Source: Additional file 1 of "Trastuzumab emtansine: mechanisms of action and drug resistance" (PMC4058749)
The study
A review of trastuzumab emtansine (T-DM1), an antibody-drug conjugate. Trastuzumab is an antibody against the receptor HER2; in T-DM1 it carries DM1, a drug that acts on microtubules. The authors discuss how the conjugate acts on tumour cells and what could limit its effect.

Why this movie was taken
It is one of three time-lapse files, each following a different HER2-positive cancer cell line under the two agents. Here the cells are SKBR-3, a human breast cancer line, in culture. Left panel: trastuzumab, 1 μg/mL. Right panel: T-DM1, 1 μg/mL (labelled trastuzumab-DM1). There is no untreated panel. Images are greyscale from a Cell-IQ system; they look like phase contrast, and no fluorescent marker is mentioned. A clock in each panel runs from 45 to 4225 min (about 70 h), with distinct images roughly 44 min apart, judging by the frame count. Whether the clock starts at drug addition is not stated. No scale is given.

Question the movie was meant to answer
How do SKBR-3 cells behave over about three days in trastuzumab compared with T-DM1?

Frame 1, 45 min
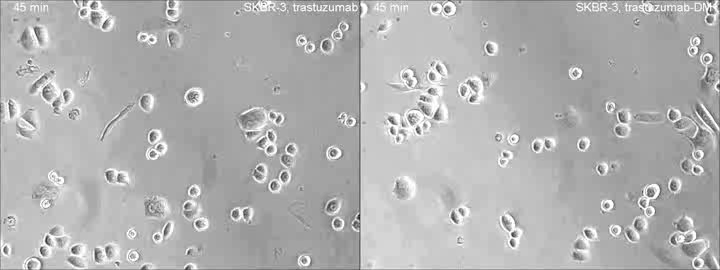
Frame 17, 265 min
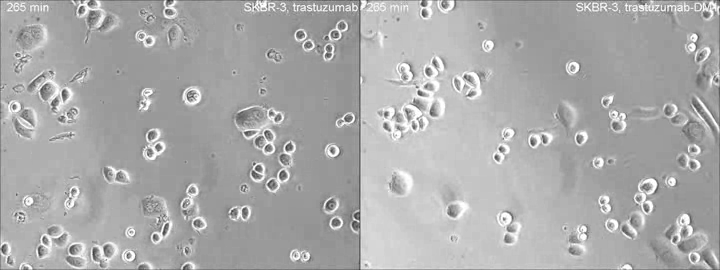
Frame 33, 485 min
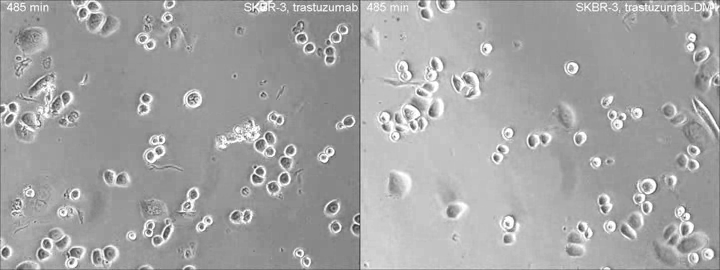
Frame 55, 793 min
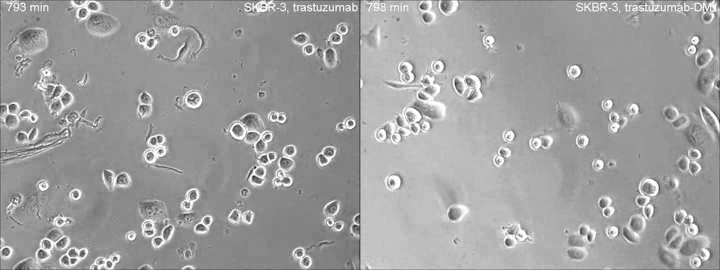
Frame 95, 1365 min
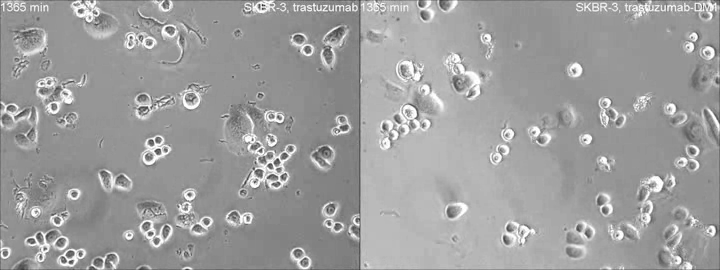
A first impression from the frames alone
One long-round cell divides into several products that end as a single giant cell outline. Seen: the cell is round from the first frame, splits into about four bodies by 1761 min, is down to two spread neighbours by 2069, loses their border at 3125 and is one broad granular outline to the end. Inference: repeated furrow regression or fusion returned an abnormal division to one multinucleate cell, so a visible division gave no lasting gain in cell number. Counting division events would overstate proliferation in such lineages. Overlap of two flat cells or loss of a product is not excluded.

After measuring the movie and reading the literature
Cancer cell splits, then rejoins into one
A breast cancer cell that had stayed round for at least 28 hours split into three or four pieces, and over the next 23 hours the pieces appeared to rejoin into one large cell; of four large-cell divisions followed in the film, two ended this way and two did not.

First, what cannot be tested: there is no DNA or membrane marker, no untreated panel and 44 min between images. Nuclear number, mechanism and drug cause remain open.

The first reader's observation holds. In the trastuzumab panel an isolated SKBR-3 cell is already round in the first image and stays so until 1717 min, at least 28 h. For most of that time a dark Y-shaped bar sits almost still inside it, which I read, without proof, as a stalled three-poled mitosis. At 1761 min it splits into about three lobes; by 1805 min there are three round bodies and one small bright body. Between 1981 and 2025 min two bodies become one. The two remaining neighbours lie side by side for about 17 h. Their border opens from one end at 3081 min, is gone by 3125, and is not seen again up to 4225 min. Border contrast falls from 101-110 grey levels to 22 within two images. No main product leaves; the fate of the small body is unclear.

Overlap of flat cells was the main doubt. Two other lineages, B and C, each began as a pair that lost its border. Both merged cells (2 of 2) later rounded as one ball and divided into three or four bodies. That argues strongly for real union there, and by analogy in cell A, which itself never re-enters mitosis.

The return to one outline is not a rule. Of four large-cell divisions I followed, chosen by eye, two returned to one (A and B). C stopped at three cells, and the large cell at (256,120) gave products still separated at 1717 min. An ordinary two-way division also stayed two. The border score did not confirm B's first merger, which rests on the images.

The best explanation is incomplete or reversed cytokinesis after abnormal mitosis, by reopening of a retained bridge or by sister fusion. A trastuzumab effect cannot be claimed: cell A was arrested before filming began, and neighbours also lose a border in the T-DM1 panel. The other two movies were not a fair test.

The source paper uses the film only to compare potency. It links giant cells and abnormal mitoses to T-DM1 and says mitotic catastrophe was absent from trastuzumab-treated JIMT-1 tumours. The sequence itself is known: multipolar division followed by daughter fusion was filmed after chrysotile, and pair fusion followed by multipolar division after heat. What is left is a new setting and a long delay, in two lineages. In such lineages, division counts overstate gain in cell number.

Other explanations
1) Two flat cells overlapping or spreading until phase contrast hides the border, about 0.08. Against: one-ended opening, no return in 18 h, one-ball rounding of B and C. For: no membrane marker; A never rounds again.

2) Loss, death or engulfment of a product, about 0.05 for the main mergers, about 0.4 for the small bright body of 1805-1893 min, whose fate is unclear.

3) Fusion with an unrelated neighbour, about 0.02: the cell is isolated through both mergers apart from debris.

4) Late furrow or bridge regression versus fusion after abscission: undecided. The 23 h delay leans to fusion; one-ended opening leans to a retained bridge. No test is possible here.

5) Focus or display change, below 0.02: other borders in the same images stay sharp.

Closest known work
PMC4891019 (opened by keyword): nearest. Chrysotile-treated RPE-1 and LC-HK2 cells; daughters fuse after 7 h in cytokinesis; multipolar divisions into 2-4 daughters are often followed by fusion to bi- or multinucleate cells, including three daughters becoming two, which may regress further. The sequence is the same. What is left as new: SKBR-3 in trastuzumab without chrysotile, and a last border lost about 23-27 h after cleavage (2 lineages); I saw no such delay in the passages read.

PMC6721694 (opened by keyword): heat-stressed MGC-803 and MCF-7; time-lapse of cytokinesis failure and pair fusion, then multipolar division; spontaneous fusion about 0.2-0.4%. Same kind as B and C; differs in stress and line.

PMC3219209 (opened by keyword): T-DM1 raises giant multinucleated cells and aberrant mitoses in JIMT-1 xenografts, by histology. Similar end product, no lineages.

PMC9957731, PMC3071733, PMC2669054: search openings only, general background.

Searches for the same sequence in SKBR-3 returned nothing matching.

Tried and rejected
Automatic area after about 2640 min: the mask joins neighbouring debris. Ridge measure inside the mask: did not separate border from granules cleanly (stays 14-38 after merger), so replaced by a straight-line border score. That score failed for B's first merger (80 at 45 min, 31-50 afterwards). General rule that multi-way divisions return to one: rejected, 2 of 4 did not. T-DM1 versus trastuzumab difference: rejected; a border between neighbours also disappears in the T-DM1 panel (837-881 min), though with no follow-up mitosis. JIMT-1 and SNU-216 counts: rejected for indistinct borders and truncated footage. Attributing the 28 h arrest to trastuzumab: rejected, already under way in the first image.

